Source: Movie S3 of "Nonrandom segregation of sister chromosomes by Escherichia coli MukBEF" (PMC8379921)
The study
The authors use time-lapse and high-throughput microscopy of live E. coli to test what the SMC complex MukBEF and the replication terminus (ter) binding protein MatP do in chromosome organization and segregation.

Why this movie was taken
It is an example of the time-lapses used to follow two chromosomal loci from mother to daughter cells without MatP. ΔmatP cells grow on an M9 glycerol agarose pad at 30 °C. Single panel: phase contrast (grey, cells dark) overlaid with fluorescent repressor–operator markers for L3 on the left chromosome arm (red) and R3 on the right arm (cyan), at −128° and 122° from the replication origin. The caption gives 19 frames, one every 10 min (about 3 h); the file repeats frames. No clock or scale bar is visible in the frames supplied.

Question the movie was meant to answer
How are L3 and R3 arranged along the cell's long axis as ΔmatP cells grow and divide, and how does the order in daughters compare with that in their mother?

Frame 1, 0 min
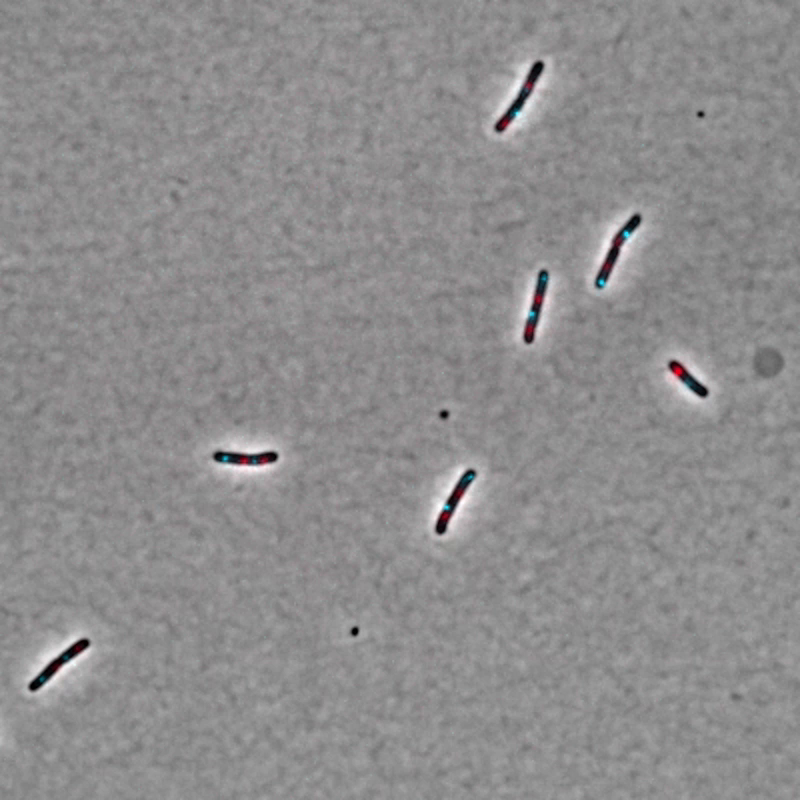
These *E. coli* each carry a circular chromosome whose left and right arms run from the origin round to the terminus, ter. In slowly growing wild-type cells, the origin usually sits near midcell with the arms in opposite halves, and the replicated sisters typically lie in the same orientation, left-right-left-right. MukBEF, thought to extrude DNA loops, helps build this layout. MatP normally binds ter, keeps MukBEF away from it and links ter to the division machinery. The cells here lack MatP, so the film asks whether arm order still passes from mother to daughters. L3 and R3 flank ter, so each pair of foci reports which way a chromosome's ter-proximal ends point.

Most of the seven cells are long and late in the cycle, with L3 and R3 already duplicated and separated. At least four show alternating R3-L3-R3-L3, so sisters can still adopt the translational order without MatP. One clearly constricting cell instead reads R3-L3 | L3-R3, a mirror arrangement with both L3 foci facing the septum; the uppermost cell is harder to read. The short cell has one resolved focus of each, L3 near one pole and R3 nearer midcell, probably an unduplicated pair early in the cycle. One frame cannot show whether any order was inherited or newly flipped.

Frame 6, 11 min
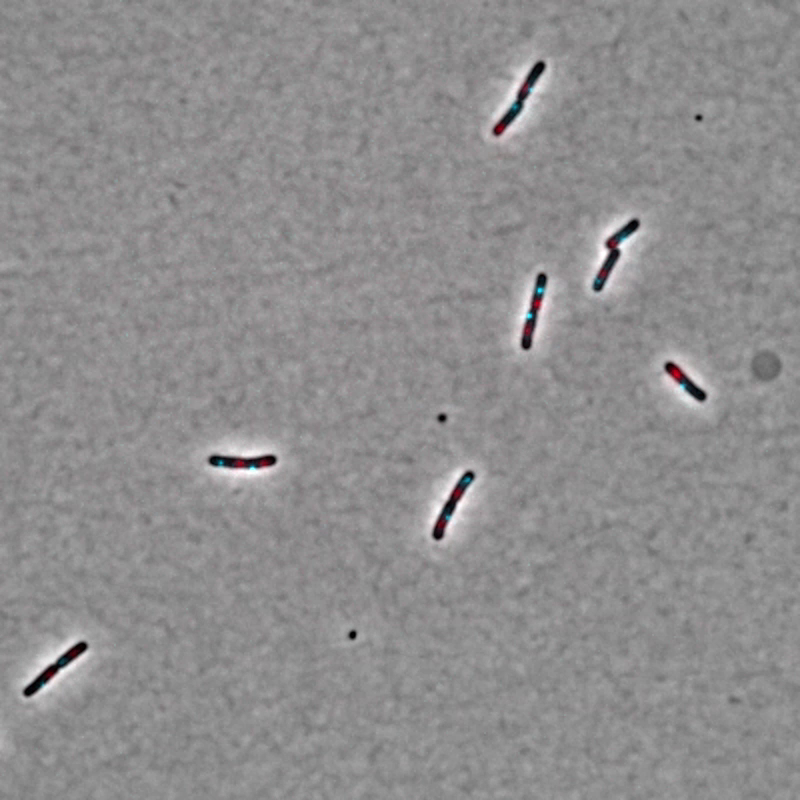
Cytokinesis has parted, or nearly parted, the cell with the mirror arrangement: its halves now meet at a sharp kink where the constriction was. FtsZ-guided wall synthesis and amidases that cleave the shared septal wall probably let the daughters pivot. Both daughters keep L3 on the new-pole side and R3 on the old-pole side, so division passes on the mirror order already laid down. Within that order the loci are loosely placed: one daughter holds L3 almost at its new pole, the other nearer mid-cell.

The uppermost cell, unclear before, now constricts and most likely reads L3-R3 | R3-L3, the opposite mirror, although L3 and R3 lie nearly side by side in one half. The lower-left cell is also pinching in, between two sets of the same order. The other long cells hold their alternating order as they lengthen slightly, and the short cell still shows one focus of each locus. No flip is evident over this interval.

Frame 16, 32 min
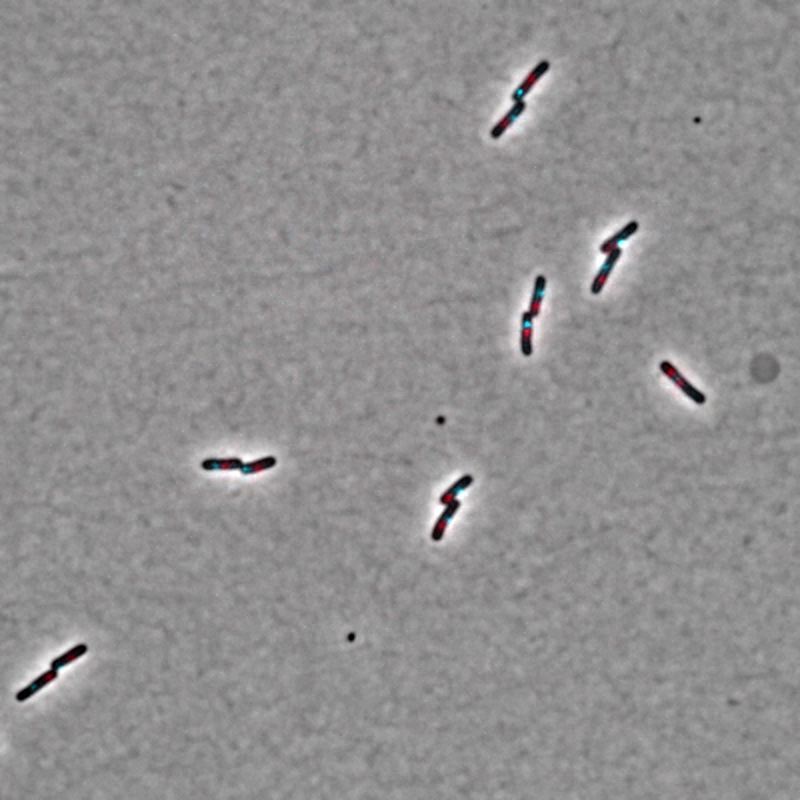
The six late-cycle cells have now divided, and one daughter has reversed its locus order. In the lower daughter of the first pair to part, L3 faced the new pole and R3 the old pole; by 21 min R3 faced the new pole and L3 the old, and this holds at 32 min. That pair now reads R3-L3 | R3-L3, so my earlier remark that division passes on the mirror order fails for this daughter. L3 and R3 both flank ter, so a swing of a ter region no longer tethered by MatP could swap them without the whole chromosome turning over, though origin-proximal markers would be needed to tell.

The other daughters keep their order: four sister pairs stay translational, and the uppermost pair, now clearly L3-R3 | R3-L3, stays mirrored.

The short cell has lengthened and seems to show two L3 foci around a faint R3, suggesting that its left-arm locus has replicated and separated; R3 duplication is not resolved.

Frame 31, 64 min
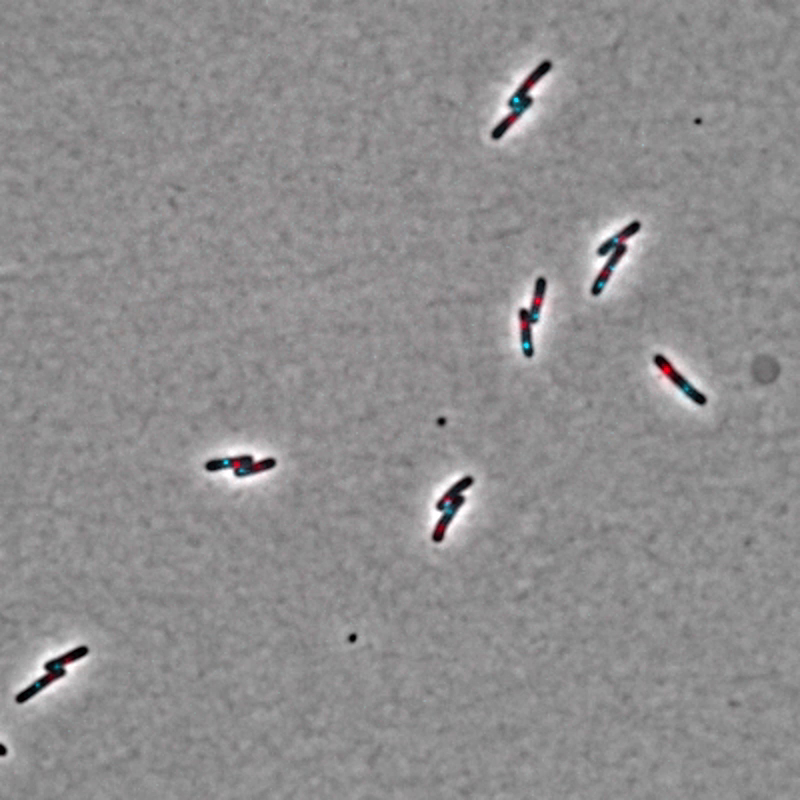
With no new division, the newborn cells are reshuffling their ter-flanking loci, and at least three daughters reverse order. In the two adjacent pairs nearest the short cell, the nearer of which was the first pair to part, both upper daughters held L3 on the new-pole side at 42 min; by 53 min R3 lies there, and this persists at 64 min. In the farther pair, the lower daughter follows between 53 and 64 min, taking the pair from R3-L3 | R3-L3 through a mirror to L3-R3 | L3-R3. A translational pair can therefore arise from separate flips, so its order need not be inherited. In the second pair to part, the upper daughter's R3 also moves beside L3 and probably past it by 64 min.

Swaps within about 10 min fit local ter-proximal DNA swinging past itself better than whole-chromosome rotation, though this remains inference: in other work MatP mainly kept replicated ter sisters paired and only marginally limited ter mobility itself [PMC7394560].

The lower daughter of the nearer pair now seems to show two R3 foci, probably from replication. The short cell settles into L3 and R3 in opposite halves, so my earlier call of duplicated L3 looks premature.

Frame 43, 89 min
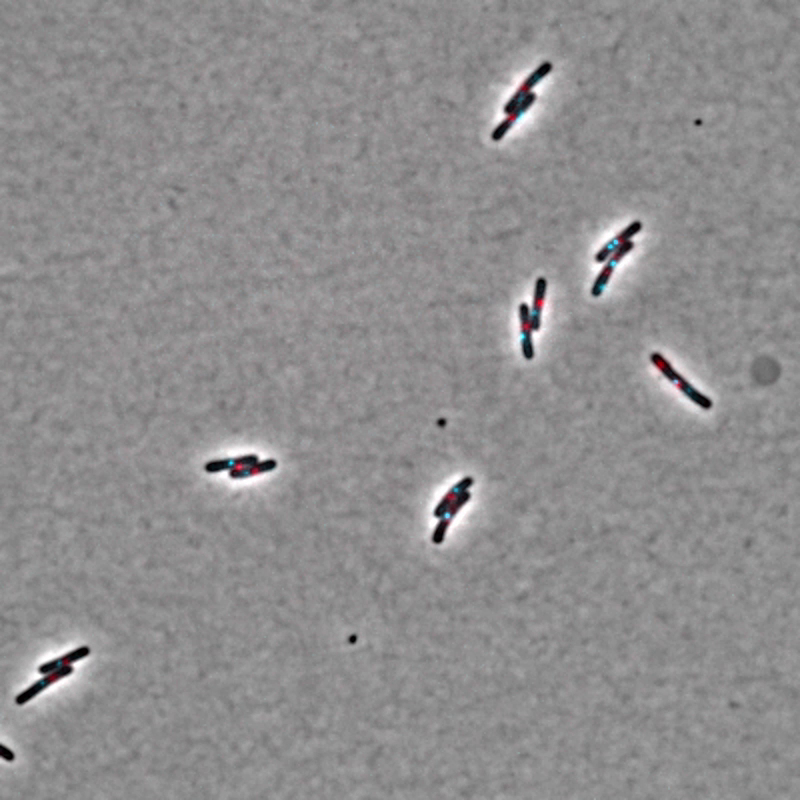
The short cell has moved into late replication and is laying out two sister chromosomes. R3 resolves into two foci by about 75 min, and a second L3 focus appears near midcell by 85 min, so the cell now most likely reads L3-R3-L3-R3, though the inner pair nearly touches and the outer R3 is faint. The translational order therefore appears to be built here without MatP as the sisters separate. R3 lies slightly closer to the origin than L3, so its earlier split fits fork order, although variable sister cohesion could also explain it.

In the first pair to part, the upper daughter now shows two close R3 foci, both on the new-pole side of L3. Its sister keeps two well-spaced R3 foci around L3, with probably a second L3 toward the new pole, so the sisters are no longer in step.

In the second pair to part, the upper daughter's R3 is back on the old-pole side of L3 by about 75 min, so its reversal was brief. Its sister's L3 is now ambiguous around R3, from either duplication or another swap. Elsewhere most cells elongate with their order kept. None has divided.

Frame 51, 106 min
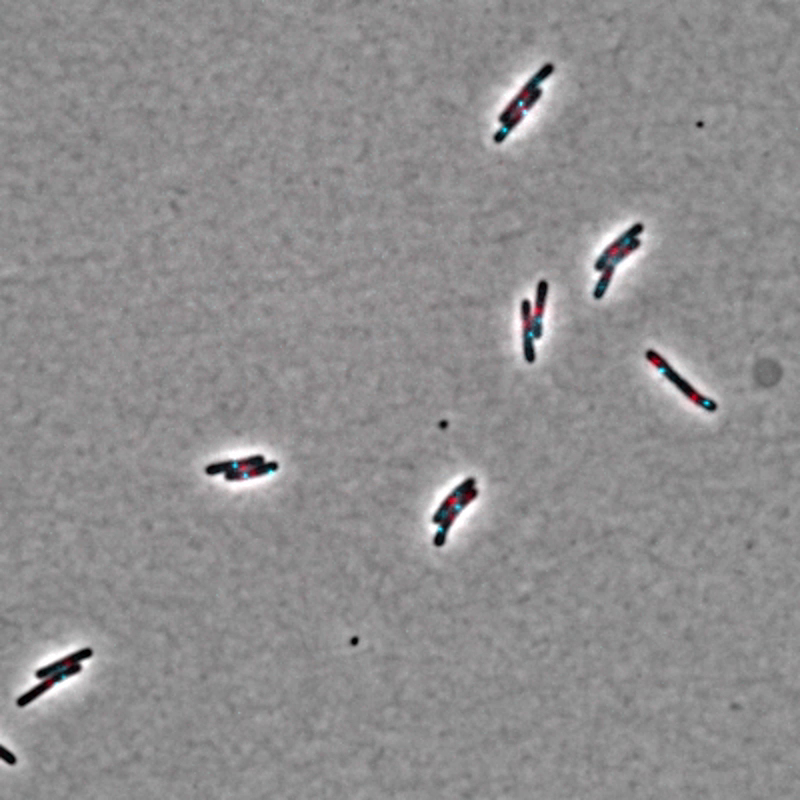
The former short cell has pulled its replicated ter-flanking loci apart and now clearly reads L3-R3-L3-R3, confirming the earlier tentative call. The inner R3 and L3, nearly touching near midcell at 89 min, were separated by a wide gap by 95 min; the layout then barely changes. Fast separation followed by a stable order fits loss of sister cohesion and capture into opposite nucleoid halves, perhaps eased because MatP no longer holds ter at midcell.

Replication is spreading through the daughters. In the uppermost pair both daughters, and in the leftmost pair one, show a second R3 focus near the old pole, beyond L3. In the second pair to part, the lower daughter resolves two R3 and probably two L3 foci, so its earlier ambiguity reflected duplication; its sister has R3 on both sides of L3 from 95 min. In the first pair to part, the upper daughter's two R3 foci now flank L3.

In the lower-left pair, the lower daughter had L3 on the new-pole side of R3 at 95 min; by 106 min two R3 foci lie on the new-pole side of L3. Here R3 duplication and a change of order fall within the same interval. No cell has divided.

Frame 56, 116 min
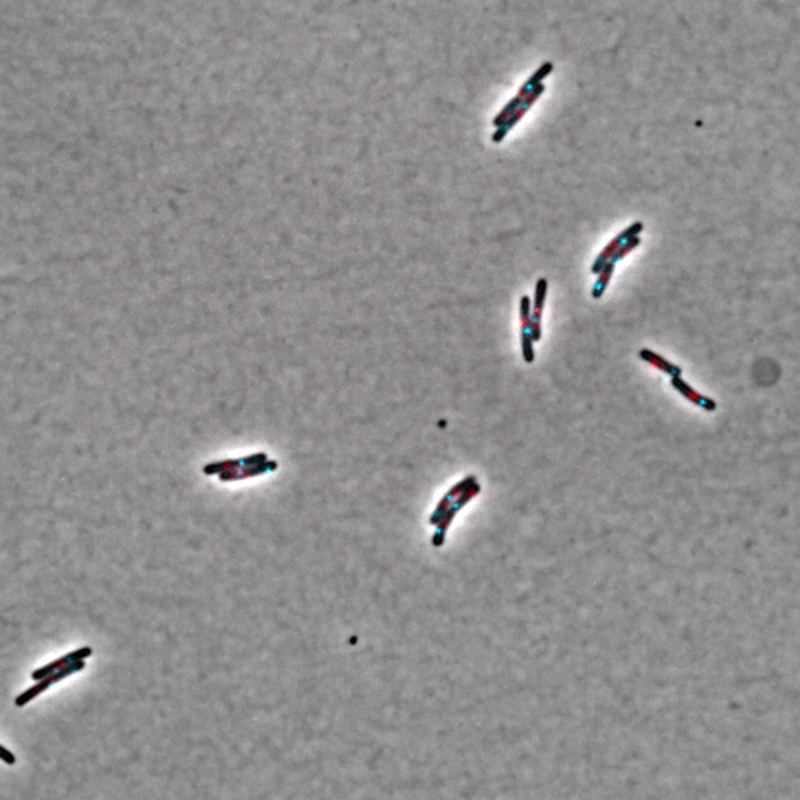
The former short cell has divided and handed its translational order intact to both daughters. At 106 min it was one rod reading L3-R3-L3-R3; by 116 min the wall has parted midway between the two locus pairs and the daughters sit side-stepped, reading L3-R3 | L3-R3. Here daughter order follows the layout built before division, without MatP. That layout puts R3 toward the new pole in the upper daughter but toward the old pole in the lower.

Order is kept while position is not: the upper daughter's L3 moves inward from near the old pole and R3 shifts to the new pole, whereas the lower daughter's loci stay in its old-pole half. Remodelling of the nucleoid as the septum closes, or loose ter-proximal DNA, could explain this; FtsK-driven DNA translocation is only a possibility.

Other cells are now separating L3 sisters. In the first pair to part, the lower daughter reads L3-R3-L3-R3 from new to old pole, and both cells of the uppermost pair most likely alternate too. In the farther neighbouring pair, the upper daughter probably shows L3 on both sides of an R3 focus. In the leftmost pair, the lower daughter's main L3 now lies on the old-pole side of R3 instead of the new-pole side, from a swap or a newly separated copy.

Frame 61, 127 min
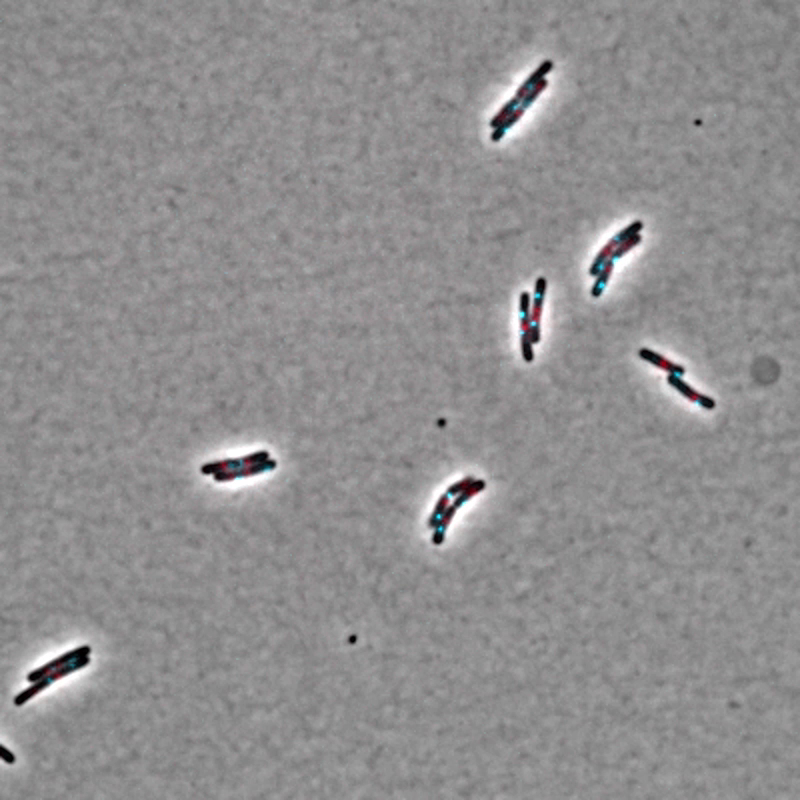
Separation of L3 sisters now gives most daughters two copies of each locus, usually in alternating order. Both cells of the lower-left pair read R3-L3-R3-L3, following R3 foci that had already separated by 106-116 min. Both cells of the uppermost pair and of the second pair to part also alternate. The layout therefore forms widely without MatP, with R3 generally parting first.

The two cells of the farther neighbouring pair both show R3 at each side of L3, but are less alike than that suggests. The upper daughter, which probably had L3 on both sides of R3 at 116 min, now has an elongated L3 signal with two maxima between its R3 foci. Its most likely order, R3-L3-L3-R3, is a mirror, so the loci have rearranged within about 10 min. The lower daughter shows one main L3 between two R3 foci, and its order is still open.

In the first pair to part, the upper daughter likewise holds an elongated L3 between two R3 foci, while its sister keeps L3-R3-L3-R3.

The newest daughters retain their inherited order, although the upper one's L3 moves further inward and the lower one's R3 draws closer to L3. No further division is evident.

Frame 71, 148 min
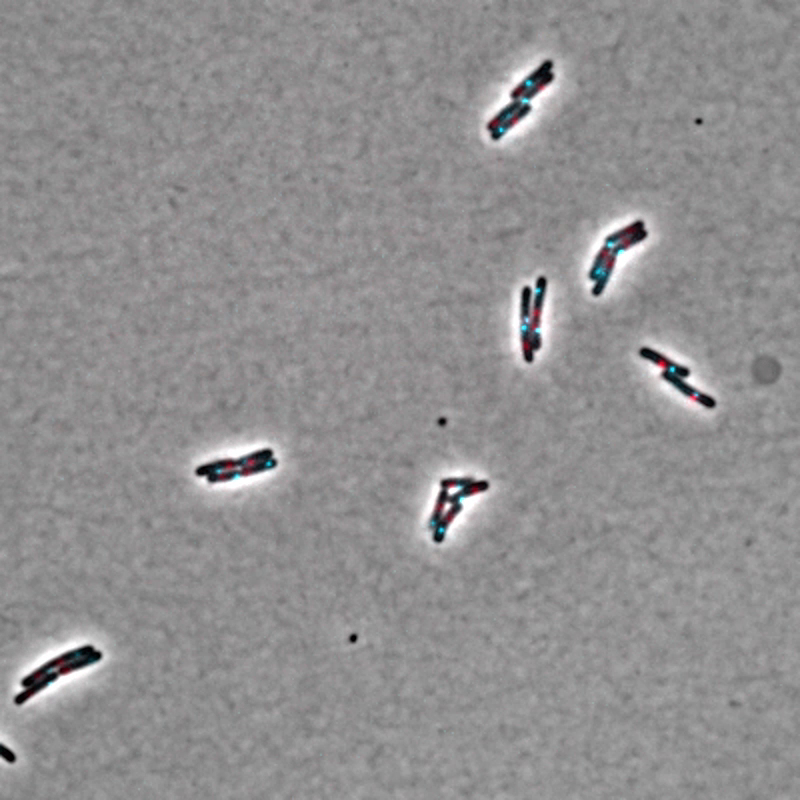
The second wave of division is under way, and translational order is mostly what reaches the septum. In the uppermost pair and in the first and second pairs to part, both cells have parted or nearly so, with notches or sharp kinks at midcell. The leftmost pair is pinching in. In the first pair to part, the upper cell sends one L3 past R3 toward its old pole by 138 min, so both cells reach division as L3-R3 | L3-R3. The uppermost pair, mirrored as sisters, carries alternating order within each cell, so translational order can be rebuilt in the next cycle without MatP.

In the second pair to part, one cell reads L3-R3 | L3-R3. Its sister alternated at 127 min, but by 148 min its upper half has L3 toward the new pole and R3 behind it, making R3-L3 | L3-R3. Order can thus change in one half around septation.

The farther neighbouring pair diverges. The upper cell resolves two L3 foci between its R3 foci by 138 min, a mirror. In the lower cell the main L3 moves past R3 toward the old pole, and faint overlap at the inner R3 may be a second L3.

In the newest lower daughter, L3 and R3 lie side by side at 138 and 148 min, so its inherited order is no longer secure. Such small, quick shifts fit local DNA movement better than whole-nucleoid rotation.

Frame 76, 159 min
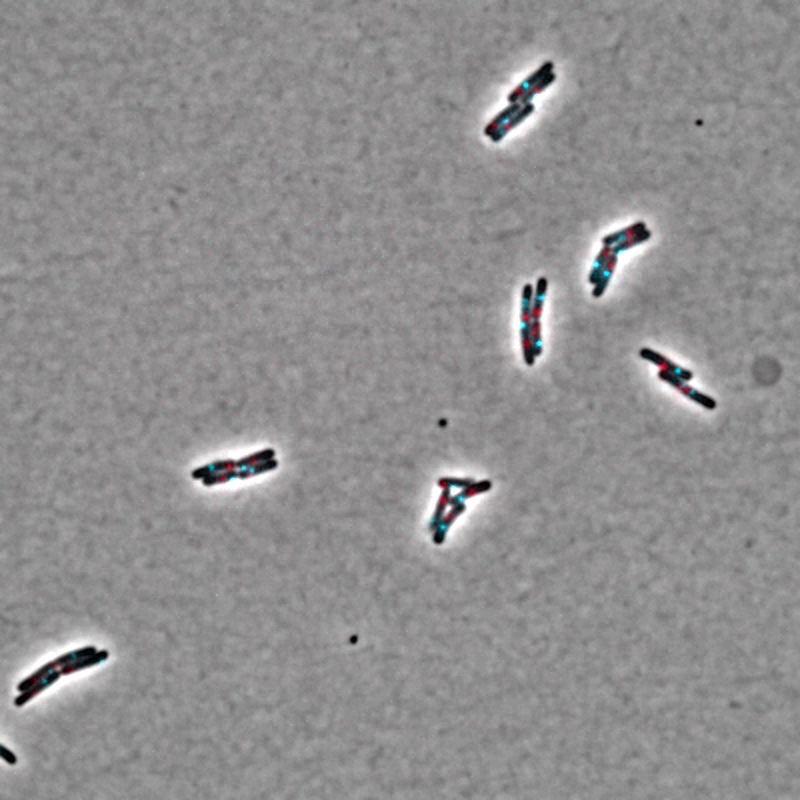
The farther neighbouring pair shows that sisters can settle into different orders when MatP is missing. The upper cell keeps the mirror R3-L3-L3-R3 that it showed at 138 min, now with the two L3 foci well apart. The lower cell, which had one L3 past the R3 foci and a suspected second L3, now clearly reads R3-L3-R3-L3. One sister thus sent an L3 copy past R3 while the other held both copies inside, so the outcome probably depended on where the L3 copies were captured. The mirror may still rearrange before division.

In the first pair to part, all four new cells appear to keep L3-R3 | L3-R3. In one upper cell R3 leaves the new pole and moves inward, while in the other it stays near the new pole. DNA relaxing back into the nucleoid after septum closure could explain the inward move, but the difference between these cousins argues against a fixed response to division. The leftmost pair is now deeply pinched, and the lower-left pair shows a midcell kink, so division is spreading.

In the newest lower daughter, both loci shift toward midcell, with L3 again apparently on the new-pole side of the main R3. L3 is drawn out along the cell and a faint second R3 is possible, so replication may have reached these loci.

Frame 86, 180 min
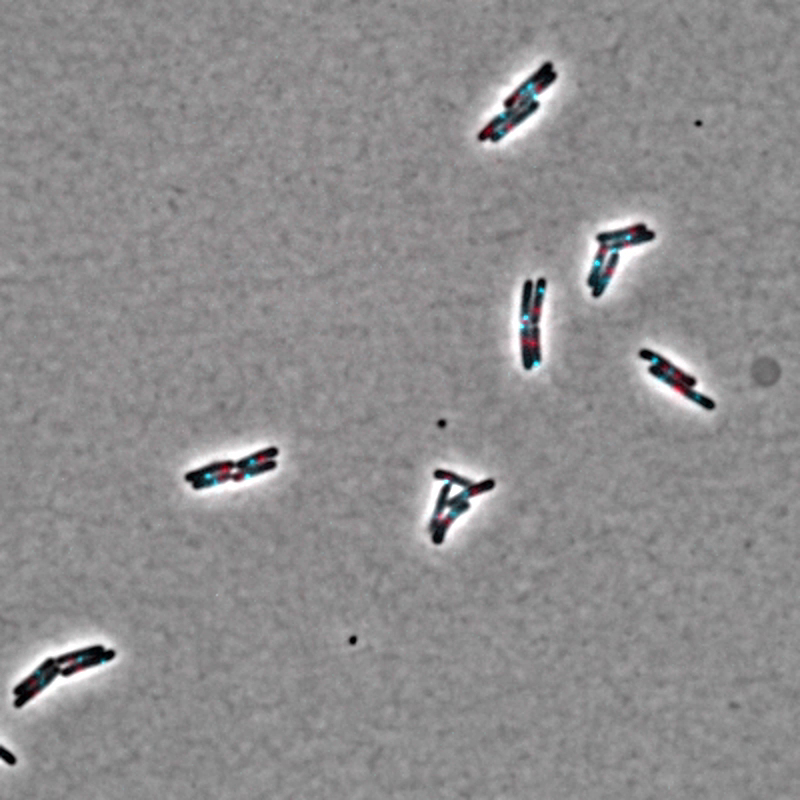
The second wave of division is finishing, while ter-flanking loci keep moving in newborn cells and at the septum. The leftmost and lower-left pairs now show gaps or sharp kinks between their halves, and the farther neighbouring pair is constricting. The lower-left cells part as R3-L3 | R3-L3, passing on the order they built. In the farther pair the upper cell keeps R3-L3 | L3-R3 as it pinches in, so its mirror reaches the septum without correction. The lower cell's polar R3 has moved inward by 169 min, crowding an L3 between the two R3 foci near midcell; at 180 min it still most likely reads R3-L3-R3-L3.

Other cells change order late. In the leftmost pair one cell read R3-L3 | R3-L3 at 169 min, but by 180 min its lower half probably has L3 at the new-pole side, a mirror. One granddaughter of the second pair to part probably swaps its loci too, while one in the uppermost pair reverses at 169 min and is back by 180 min.

The newest lower daughter has R3 on both sides of an elongated L3 from 169 min, probably after R3 duplication. Its sister shows R3 on the old-pole side of L3 at 169 min, and by 180 min alternates as R3-L3-R3-L3, so the apparent reversal accompanies duplication.

Without MatP, translational order can form and pass through division, but does not reliably persist.

